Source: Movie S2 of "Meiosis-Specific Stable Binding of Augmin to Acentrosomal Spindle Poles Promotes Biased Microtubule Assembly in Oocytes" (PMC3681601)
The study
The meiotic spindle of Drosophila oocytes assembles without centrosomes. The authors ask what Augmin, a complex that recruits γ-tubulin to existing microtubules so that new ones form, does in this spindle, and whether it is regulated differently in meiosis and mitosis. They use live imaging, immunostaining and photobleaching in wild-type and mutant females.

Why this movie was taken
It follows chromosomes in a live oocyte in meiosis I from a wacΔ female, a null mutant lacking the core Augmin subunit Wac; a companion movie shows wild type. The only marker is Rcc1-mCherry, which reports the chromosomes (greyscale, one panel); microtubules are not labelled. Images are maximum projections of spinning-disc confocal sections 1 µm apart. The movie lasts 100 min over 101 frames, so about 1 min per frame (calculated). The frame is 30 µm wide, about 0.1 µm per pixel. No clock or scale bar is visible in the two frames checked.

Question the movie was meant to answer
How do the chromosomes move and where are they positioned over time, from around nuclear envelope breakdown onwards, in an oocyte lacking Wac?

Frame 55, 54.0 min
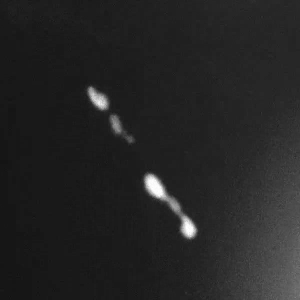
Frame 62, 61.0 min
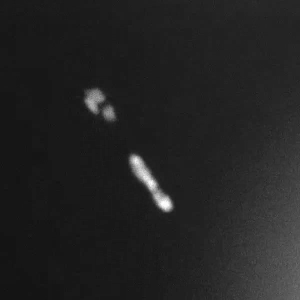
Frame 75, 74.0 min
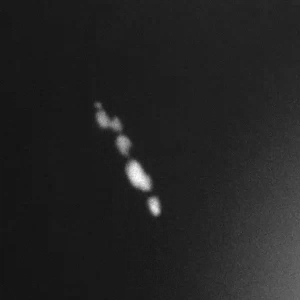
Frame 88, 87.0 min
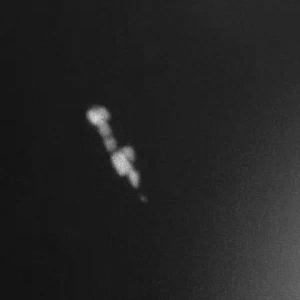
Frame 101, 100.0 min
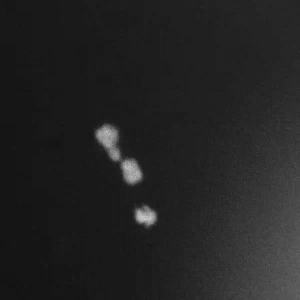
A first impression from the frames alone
One chromosome body stays almost still while its neighbours shuttle past it. Seen: from about 65 min, and most clearly from 74 to 100 min, the largest oval body drifts only about 2 µm in total. The small body on one side repeatedly approaches and leaves it, the beaded strand on the other side changes length, and a ring-like body moves past. By 100 min it sits close to the midpoint of the set. The notes say stable positioning never develops, which may be too general. Inference: one bivalent may have reached a balanced, bi-oriented state while the others have not. Loss of Wac would then make balance harder or less likely for each chromosome, without abolishing it. The body's identity between 62 and 72 min is uncertain because bodies merge there.

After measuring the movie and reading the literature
Big central chromosome moves less briefly, then drifts
In one fly egg lacking Augmin, the biggest chromosome body stays nearly still for about 12 minutes while others move around it, then drifts almost 3 µm and back, so it moves in smaller steps than a small neighbour but is not parked.

In Drosophila oocytes the chromosomes organise their own spindle, spread along it, then gather at its equator. Without the Augmin subunit Wac they spread too far. The first reader proposed that one chromosome here had nevertheless found balance.

The test that would decide this, centromere positions relative to the poles, cannot be run: only chromatin is labelled, in projection. The motion itself was tested, and partly came out against the claim. The central body covers 3.6 µm over frames 74-101, and is quiet in only 4 of 17 twelve-frame windows. After frame 85 it travels 2.6 µm in six minutes and then returns. Its step sizes do not clearly differ from those of the groups on either side, and other groups are quieter in 14 of 27 ten-frame windows. Its midpoint position comes late.

What stands is narrower. The body is a real, smooth oval with about a third of the chromosome signal. In frames 74-85 its SD is 0.32 µm, against 0.85 µm for the small body below, and isolated frames alone give the same value. The small body makes the larger step in 14 of 19 paired minutes (ratio 0.38, 95% 0.28-0.64), or 11 of 16 without its largest jump. One ring-like body slides past it at frames 84-90. Drift and localisation noise are too small to explain this. Merging at frames 70-76 leaves earlier identity uncertain.

So a large body moves in smaller steps than one small neighbour, inside a chain that drifts. A large autosomal bivalent is the likeliest identity; that is inference. Hughes and colleagues described small achiasmate chromosomes crossing the midzone and proposed that chiasmate ones oscillate less, perhaps because of size. Separated autosomes moving on the spindle are also known in gamma-tubulin mutants. What is left as new is a per-body measurement in one wac oocyte.

The source paper states that homologous centromeres in wac are mostly bi-oriented, so bi-orientation alone would not set this body apart. The paper plots only the spread of the whole set. This oocyte is the extreme curve, the only 1 of 6 still above 8 µm at the end, and Fig 1A stops at 53 min. The wild-type chromosomes have merged by then and offer no late control. Stable balance of one bivalent is possible, but not shown.

Next: label centromeres and microtubules, track every body in 3D in several wac oocytes, and ask whether the quiet body is always the same chromosome.

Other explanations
1) One bivalent stably balanced while others are not (first reader), about 0.15. For: net displacement -0.1 µm over frames 74-101 and a near-midpoint position at the end. Against: 2.6 µm excursion in 6 min, 3.6 µm range, fractional position from about 0.65 to 0.42. The deciding test (centromere positions with microtubules) cannot be run on this movie.
2) Selection and geometry, about 0.25: a middle body is hemmed in and a quiet window chosen by eye will exist. For: other groups are quieter in 14 of 27 windows, and the group above has its own quiet stretch (frames 87 on, SD 0.39); 4 of 17 windows only. Against: the small-body contrast survives removal of its largest jump, and the central body's quiet stretch is the quietest of the three.
3) Merging, projection or segmentation artefact as the whole cause, about 0.05. For: merged frames 70-76 and 87-89. Against: the isolated frames and five centroid settings agree; noise 0.05 µm.

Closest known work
Nearest: PMC2615114 (Hughes 2009; passages opened): live Drosophila oocytes where achiasmate X and 4 chromosomes oscillate and cross the midzone around a main mass, with chiasmate ones proposed to oscillate less, perhaps because of size. Same: big body moving less, smaller ones shuttling and passing. Differs: achiasmate-X and nod backgrounds, often short movies, no wac. Left as new: only a per-body measurement in one wac oocyte.
PMC3154956 (gamma-Tub37C mutants; passages opened): autosomes physically separated on the spindle ('autosomal slippage'), dynamic live, later congression in many. Differs: gene; no single quiet body in the passages read.
PMC3681601 (source, opened): whole-set spread only.
PMC6168254 (passages opened): Augmin and Subito act complementarily; no single-chromosome tracking in the passages read.
PMC2699157 (Meireles 2009, Wac): not openable; its bi-orientation result is known here only through the source paper.

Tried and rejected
Automatic nearest-body tracking jumped between bodies and was replaced by hand-seeded tracks, checked under five centroid settings. Stage drift, repeated frames and localisation noise were rejected as causes. Measuring against the midpoint of the neighbouring groups did not make the body still: SD 0.86, range 2.9 µm. The small-body track has one gap (frame 90), and its identity from frame 91 on is inferred. Wild type as a motion control was rejected: about 59 near-duplicate frame pairs and no separate late body; its whole-mass step (0.62 µm per about 1.1 min in 2D) includes spindle movement and is not comparable.

